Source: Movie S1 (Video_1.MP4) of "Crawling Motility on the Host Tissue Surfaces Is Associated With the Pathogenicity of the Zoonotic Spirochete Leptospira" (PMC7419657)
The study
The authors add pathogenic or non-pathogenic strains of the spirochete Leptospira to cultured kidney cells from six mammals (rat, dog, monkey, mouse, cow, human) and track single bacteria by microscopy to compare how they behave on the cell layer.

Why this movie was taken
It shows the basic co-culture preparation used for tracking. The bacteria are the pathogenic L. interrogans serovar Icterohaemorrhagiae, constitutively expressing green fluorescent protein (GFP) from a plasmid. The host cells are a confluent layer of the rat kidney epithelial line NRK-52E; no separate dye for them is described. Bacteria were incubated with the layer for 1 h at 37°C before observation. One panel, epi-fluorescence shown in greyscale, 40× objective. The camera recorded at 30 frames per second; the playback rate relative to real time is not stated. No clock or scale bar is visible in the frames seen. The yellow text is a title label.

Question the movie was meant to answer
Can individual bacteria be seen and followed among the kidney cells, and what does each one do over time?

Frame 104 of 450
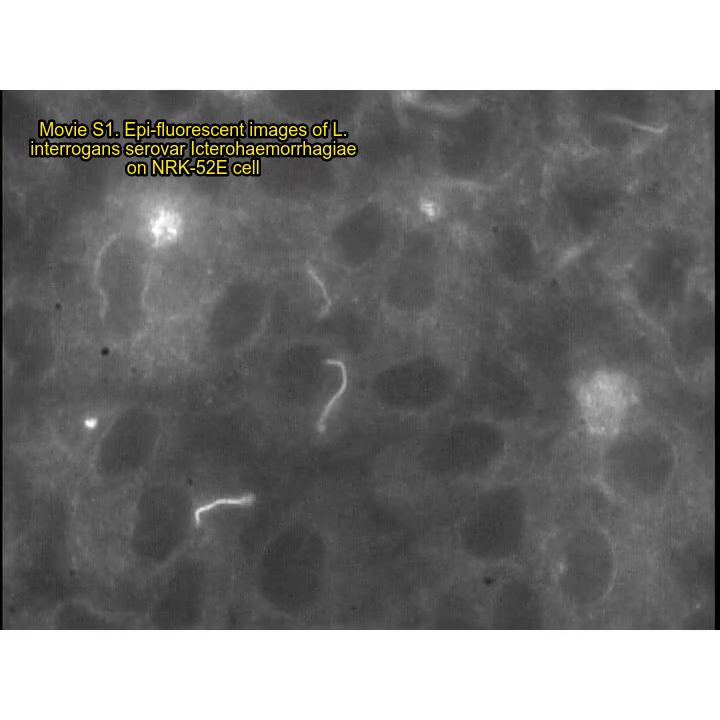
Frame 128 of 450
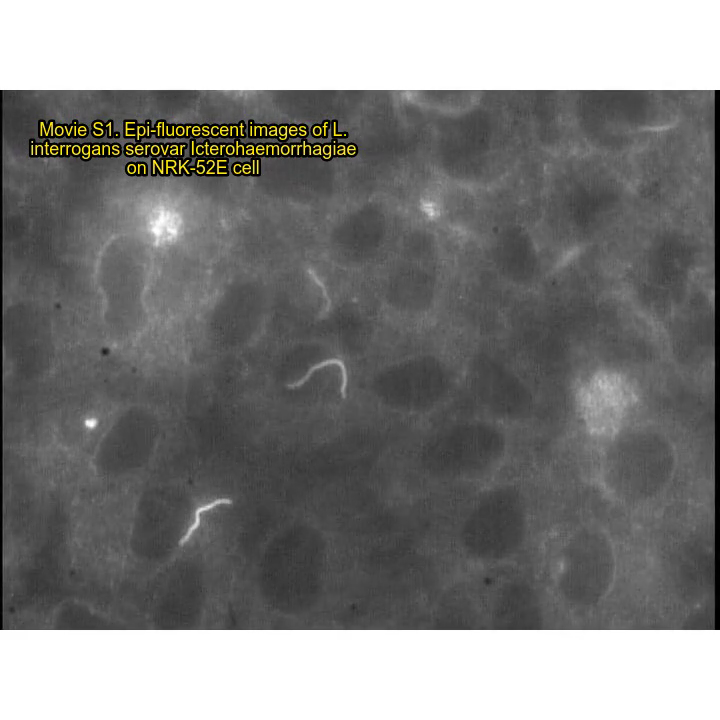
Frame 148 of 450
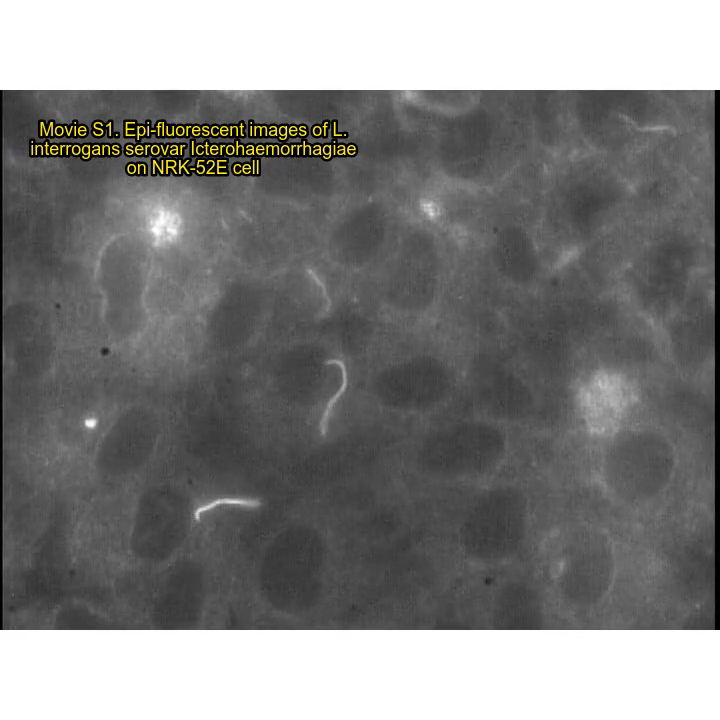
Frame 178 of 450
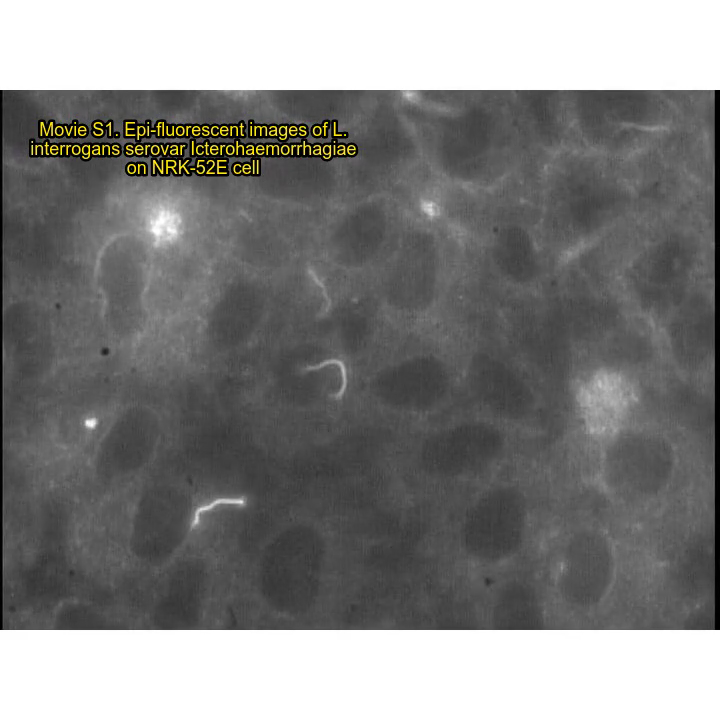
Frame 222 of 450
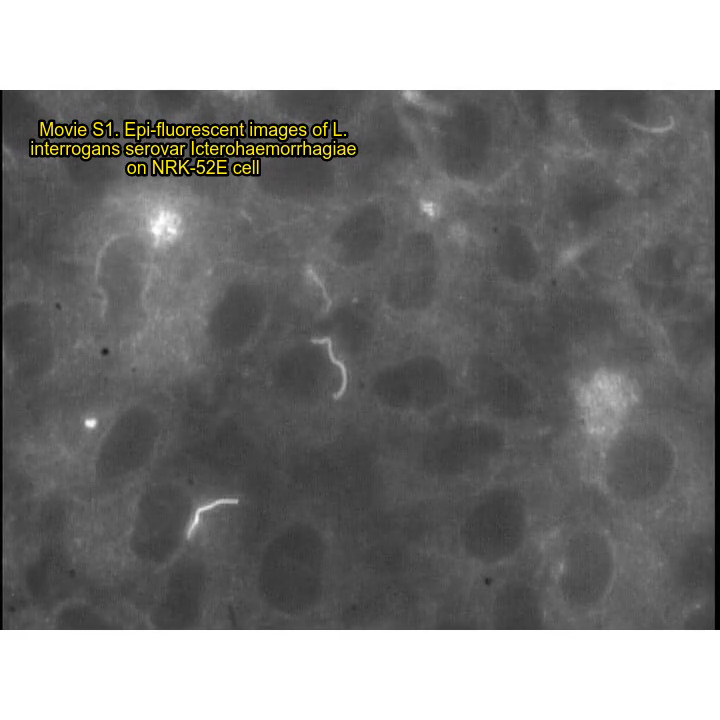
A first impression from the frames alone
The two separate crawlers often reverse at nearly the same time. Seen: the curved cell is extended at 104, drawn up at 116-129, extended at 142-148, drawn up at 178, extended at 206 and drawn up at 222-231. The focused cell is out at 104, in at 128, out at 142-148, in at 193, out at 206 and in at 231. While the curved cell is stalled, its rear still relaxes at 321-347 as the focused cell runs out, and draws up by 364 as it retreats. Both slip back around 424-435 and both run forward at 437-450. The travel directions differ, so stage drift cannot produce this. My notes stressed separate schedules, which is true of exact turn times but hides the shared order. Match is weak before 104 and fails near 283-296, 167 and at the focused cell's turn near 388. Inference: chance alignment of two similar intrinsic reversal rhythms is the leading explanation; a shared cue such as illumination or local chemistry is a speculative alternative. Flow coupling at this distance seems unlikely.

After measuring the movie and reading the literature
Two crawling bacteria's matching turns: probably chance
Two spirochetes crawling back and forth on rat kidney cells turn at similar times somewhat more often than expected, but their motion as a whole is not coordinated, the excess is borderline and depends on how they are tracked, and with only one such pair chance remains the likeliest reading.

Leptospires crawling on epithelial cells often shuttle back and forth. The first reader thought two of them, about two body lengths apart on a rat kidney layer, reverse together from frame 104, and suspected chance. The decisive tests, many pairs and varied excitation light, cannot be run: this is one pair in one movie.

The described poses are real and the field does not drift. I traced both centrelines and measured motion along each body, every second frame.

Overall travel is not coordinated. Velocity correlation is 0.09 over the movie (p=0.29), 0.24 from 104 (p=0.10) and 0.38 in the best stretch (p=0.12); before 104 it is negative (-0.53). Across nine segments it is positive in five and negative in four. Pairing these cells with bacteria from movie S3, which cannot interact, reaches the observed value in 8%, 12% and 36% of cases, one-sided, for 104-250, 104-450 and the whole movie.

Turn timing speaks partly against chance, and my first report understated this. Same-type turns fall within six frames for 9 of 21 turns of one cell and 9 of 17 of the other; any-type turns within ten frames for 18 of 21. Corrected for the settings tried, the whole-movie excess has p=0.10 and 0.052 with the main tracker, and p<0.005 and 0.014 with the end-based tracker. Inside the reader's window it is stronger still, exceeded by none of 36 cross-movie pairings, but that window was chosen by eye; shifting whole tracks gives 0.11 and 0.019. Large turns show no excess, 2 of 11. Position correlation is also nominally significant (p=0.024).

It does not repeat: in S3, 0 of 3 pairs are significant by velocity or corrected turn timing, the lowest being 0.06; one has position p=0.026. S2 has a single crawler. Strong coupling would have been detected, weak coupling not reliably.

Cause is untested. A light cue is unlikely: background is steady to 0.3% and swimming L. interrogans is reported not to react to light. The bodies stay at least 87 px apart. Flow was not measured.

The source paper reports frequent reversal and analyses cells singly; Figures 1-4 and S2 show no pairwise timing. My searches found no report of synchronised Leptospira reversals.

Verdict: the coincident turns are a borderline excess in one pair, without matched travel. Chance, the reader's leading inference, remains likeliest (about 85%), but is not proven.

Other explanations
1) Weak or intermittent shared cue of unknown nature, chemical or via host cells (about 10%). For: the turn excess above. Against: no lasting sign, fails for large turns, 0 of 3 S3 pairs. Cause untested: needs many pairs within and across fields.
2) Shared illumination cue (about 1%). Against: image background steady, 91.7 with s.d. 0.28 grey levels; L. interrogans is reported not to react to light, tested on swimming (PMC9043183). Excitation light was not varied here.
3) Contact or flow coupling (about 2%). Contact excluded between these two bodies in the tracked plane: gap never below 87 px, centroids 118-220 px, median 176, about 2-2.5 body lengths. Flow not measured.
4) Tracking or recording artefact inflating small-turn matches (about 2%). Drift is excluded. Images change mainly every second frame and both cells share that sampling; the excess depends on the tracker, and C is folded and defocused after about 364.

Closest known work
PMC7419657 (source, opened): nearest. Same crawlers and frequent reversals, scored singly. Left as new: only the question of whether two cells turn together, which is unproven.
PMC7434897 (opened, passages): frequent reversal of single Leptospira, including L. interrogans, at a liquid-gel border; swimming rather than crawling on host cells, and no between-cell timing in the passages read.
PMC8837006 (opened, passages): review of crawling and reversal; discusses coordination of two flagella within one cell, not between cells.
PMC9043183 (opened, passages): light changes reversal in L. kobayashii; L. interrogans does not react.
PMC10803039 (abstract only): mechanosensitive and contact-dependent reversal in Myxococcus; different organism, and contact is absent here.

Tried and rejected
My first report called the match no better than chance. It left out the any-type turn counts (p about 0.01); reanalysis shows a borderline excess, so that claim is withdrawn.
The end-based tracker agrees with the main one in velocity (0.99 F, 0.93 C) and gives F-C r=-0.00 whole movie, 0.40 (p=0.12) in 104-250, but a stronger turn excess; neither is clearly the better.
A nearly stationary third cell seemed to follow F in 104-250 (r=0.47, 0 of 57 shifts); rejected because r falls to -0.23 and -0.06 at higher segmentation thresholds.
Frames 1-364 alone give velocity r=0.11, p=0.37.
Not run: end-based tracker on S3; many pairs or fields; varied excitation light.

